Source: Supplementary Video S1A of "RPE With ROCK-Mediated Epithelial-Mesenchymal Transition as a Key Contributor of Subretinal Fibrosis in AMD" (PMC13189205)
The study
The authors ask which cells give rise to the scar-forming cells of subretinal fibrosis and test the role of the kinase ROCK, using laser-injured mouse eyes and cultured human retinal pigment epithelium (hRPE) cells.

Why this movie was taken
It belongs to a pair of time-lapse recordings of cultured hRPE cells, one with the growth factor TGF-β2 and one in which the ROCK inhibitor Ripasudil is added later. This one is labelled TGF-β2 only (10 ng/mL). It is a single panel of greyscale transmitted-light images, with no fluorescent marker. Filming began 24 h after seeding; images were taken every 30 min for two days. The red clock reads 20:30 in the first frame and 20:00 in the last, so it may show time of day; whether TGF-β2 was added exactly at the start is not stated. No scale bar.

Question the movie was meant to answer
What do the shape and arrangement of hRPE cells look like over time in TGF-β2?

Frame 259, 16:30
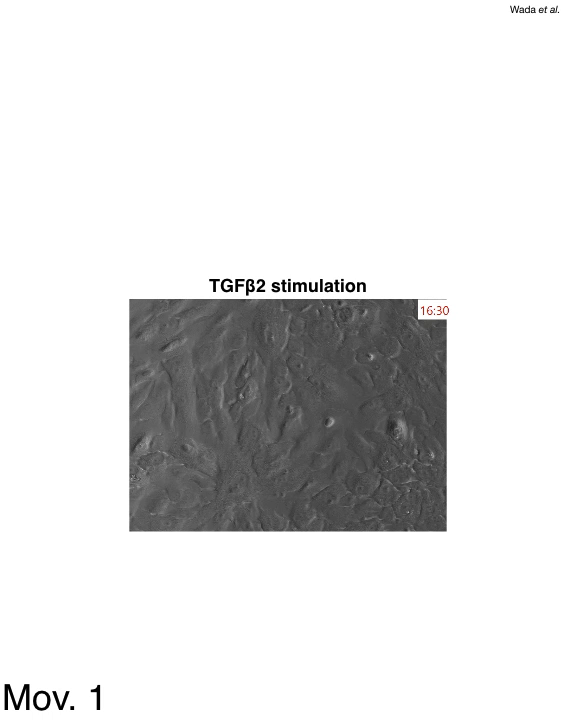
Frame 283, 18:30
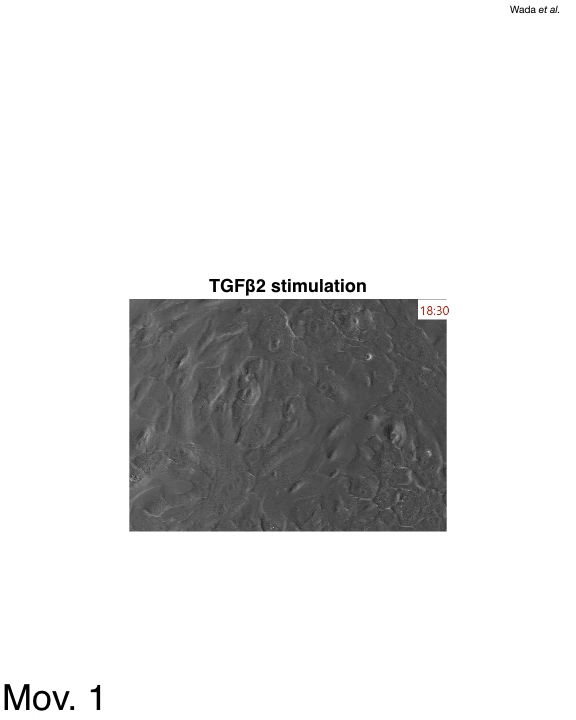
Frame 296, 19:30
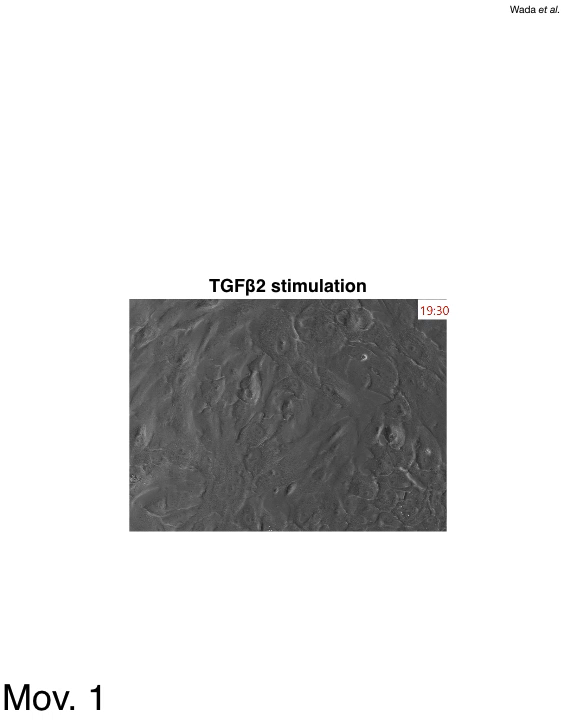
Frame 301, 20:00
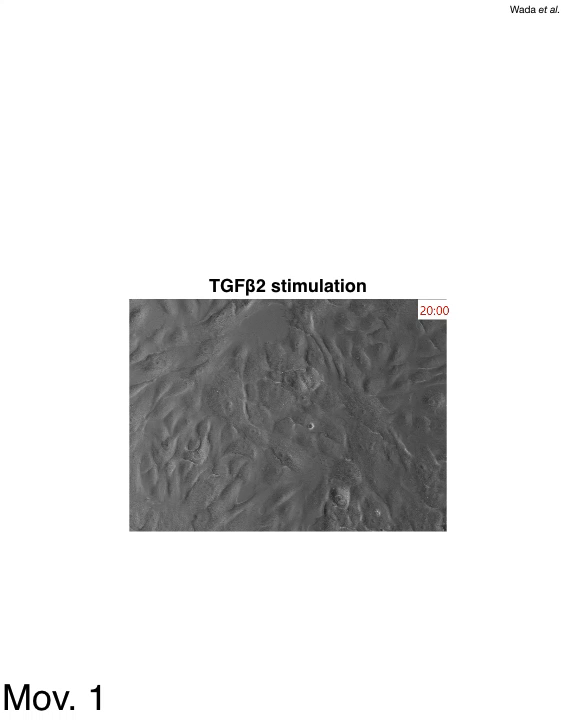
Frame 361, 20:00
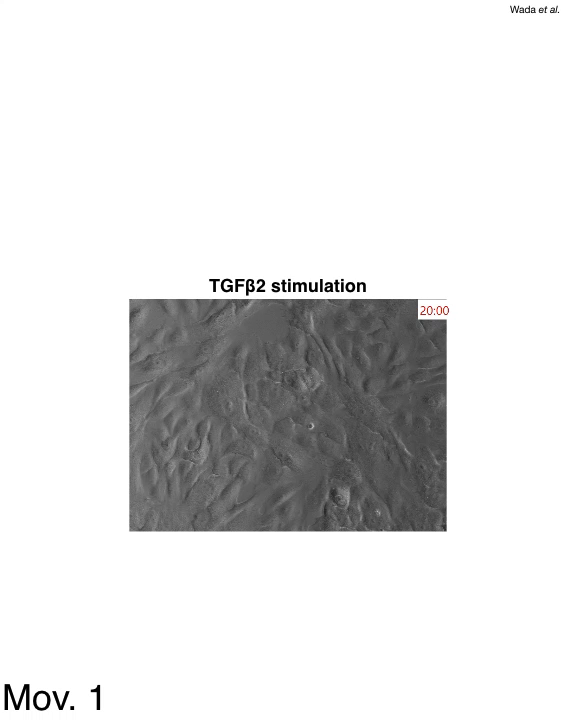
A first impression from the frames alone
The field shifts at 20:00 and is almost back in place at 20:30, yet the same cells look far more slender and ridged. Seen: three landmarks shift together between 19:30 and 20:00. In the 20:30 still the small refractile body and the far-flank granular patch lie close to their 19:30 positions, so 19:30 and 20:30 can be compared cell by cell. Within that hour the soft ridges beside the central granular cell become a dense stream of narrow, high-relief bodies. Two readings matter. (a) Optics: refocusing or a changed meniscus reveals slender cells that were already there, so earlier images underestimate elongation. (b) Biology: handling makes the cells contract. Cooling can depolymerise microtubules, which is known to release GEF-H1 and activate RhoA; fresh medium or shear could also act. A ROCK inhibitor acting within half an hour would be expected to lower tension, so a gain in relief is not its obvious first effect. If (b) holds, part of the later broadening under Ripasudil could be recovery from handling.

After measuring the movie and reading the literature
Opening "TGF-β2" image comes from the drug movie
In the one well filmed, the striking first picture of the movie labelled "TGF-β2" is really the 20:30 picture from the companion drug movie; the rise in surface relief is real but the cells did not become more slender, and an early drug effect mixed with a change in imaging is the likeliest, untested, cause.

The reader compared 19:30, 20:00 and 20:30 images of retinal pigment epithelium cells in TGF-β2, saw the field shift and return while the same cells became more slender and ridged, and offered optics or handling contraction. One limit comes first: this is one well, without vehicle, sham handling or focus series, so the cause cannot be tested.

What is firm is the picture history. The still that opens the TGF-β2 movie is the 20:30 frame of the Ripasudil movie (r=0.996), and the 20:00 frames of the two files are the same image (r=0.99). The clock runs on to 48:00, so both files come from one elapsed-time recording. The opening picture should not be taken as the TGF-β2 starting state.

The relief gain is real. It rises 1.3-fold by 20:00 and a further 1.6-fold by 20:30, with 98% of 45 tiles up overall; none of 94 other half-hour steps changes by more than about 4%. The claimed slenderness is not confirmed. Coherence is flat in the matched region, though slightly up in other averaging windows, while aspect ratio falls and features become shorter and more numerous.

The cause is inferred. Brightness jumped before the 20:00 frame, yet most relief arrived in the next half hour with brightness steady. One refractile body did not gain contrast (131, 125, 138). A linear filter turns 20:00 into 20:30 poorly, explaining 37% of held-out variance against 58-70% in six ordinary intervals. These weigh against a simple gain or blur change. Against my reading, fine contrast also rose 1.4-fold, relief had begun to rise by 20:00, a nonlinear optical change would escape these tests, and the gaps I see at 20:30 were not picked up automatically. Contraction from handling should fade, but relief persists to 48 h.

The simplest account, about 55%, is early Ripasudil action plus some optical change. The same drug makes trabecular meshwork cells retract and round by 60 min, with fewer actin bundles at 30 min, which weakens the reader's premise. However, another ROCK inhibitor spread ARPE-19 cells. That the drug was present by 20:30 rests on the movie title and dish movement; the paper says only 24 hours after TGF-β2.

The paper describes the eventual return to epithelial form, not this step, and its figures are endpoints. What remains is a correction to how the movie should be read, and a possible early effect of a known kind. Vehicle and drug additions filmed every minute with focus stacks would settle it.

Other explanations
1. Optics only (medium volume or meniscus, condenser alignment, refocus), about 28%.
- For: brightness +10 grey levels and shading tilt -20 to -32 at 20:00; fine band up 1.4-fold; the meniscus effect in multiwell plates is established; images were chosen from focus stacks.
- Against: illumination change preceded most of the relief; the refractile body did not gain contrast; the linear-filter test fits poorly.
- Not excluded without a focus series.

2. Handling or cooling makes cells contract through microtubules, GEF-H1 and RhoA, about 14%.
- For: two field displacements show handling; part of the relief was present at 20:00.
- Against: aspect ratio does not rise; relief lasts 27.5 h where recovery would be expected (inference); the drug blocks the ROCK step of this route. Nothing in the movie reports temperature, myosin or RhoA.

3. Different cells or drift, under 3%: landmarks match in registration.

4. Ordinary TGF-β2 progression: unlikely as main cause, since relief drifted down over 0-19:30 (3.75 to 3.28).

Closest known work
Nearest: PMC4725980 (opened). K-115 (Ripasudil) 1-10 µM caused retraction and rounding of monkey trabecular meshwork cells at 60 min, with actin bundles reduced at 30 and 60 min, reversible within 2 h of washout. Same drug and time scale. It weakens the premise that gained relief is not an obvious early effect of ROCK inhibition. Left as new, if the cause is the drug: the earlier (within 30 min) relief gain in TGF-β2-treated RPE, in one well.

Others:
- PMC11426248 (opened): Y-27632 enlarged ARPE-19 attachment area and drew out protrusions. This points to spreading rather than rounding in the same lineage, so it partly goes against my reading.
- PMC2806300 (opened): single kinase inhibitors, ROCK included, did not reverse TGF-β1-induced stress fibres in kidney cells at 24 h (lower drug dose); goes partly against me.
- PMC12178431 (opened): Ripasudil suppresses RPE transition; no early imaging in the passages read.
- PMC10082838 (opened): meniscus effect on phase contrast; supports the optical rival.
- PMC6607728 (abstract opening only): Y-27632 and RPE motility.

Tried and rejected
- Time-of-day reading of the clock: rejected, the companion runs to 48:00.
- Whole-field registration across the handling step failed (NCC about 0.1); only tile shifts are used, and several tiles lacked overlap.
- SIFT unavailable.
- Smooth-patch detector for gaps: too insensitive, found almost nothing even where gaps were visible; no weight given.
- A suspected second handling event near 45:00: no displacement over 2 px listed, so no sham-handling control exists.
- Refractile body was re-measured with one fixed disc because two earlier windows disagreed (111 or 138 at 20:30).

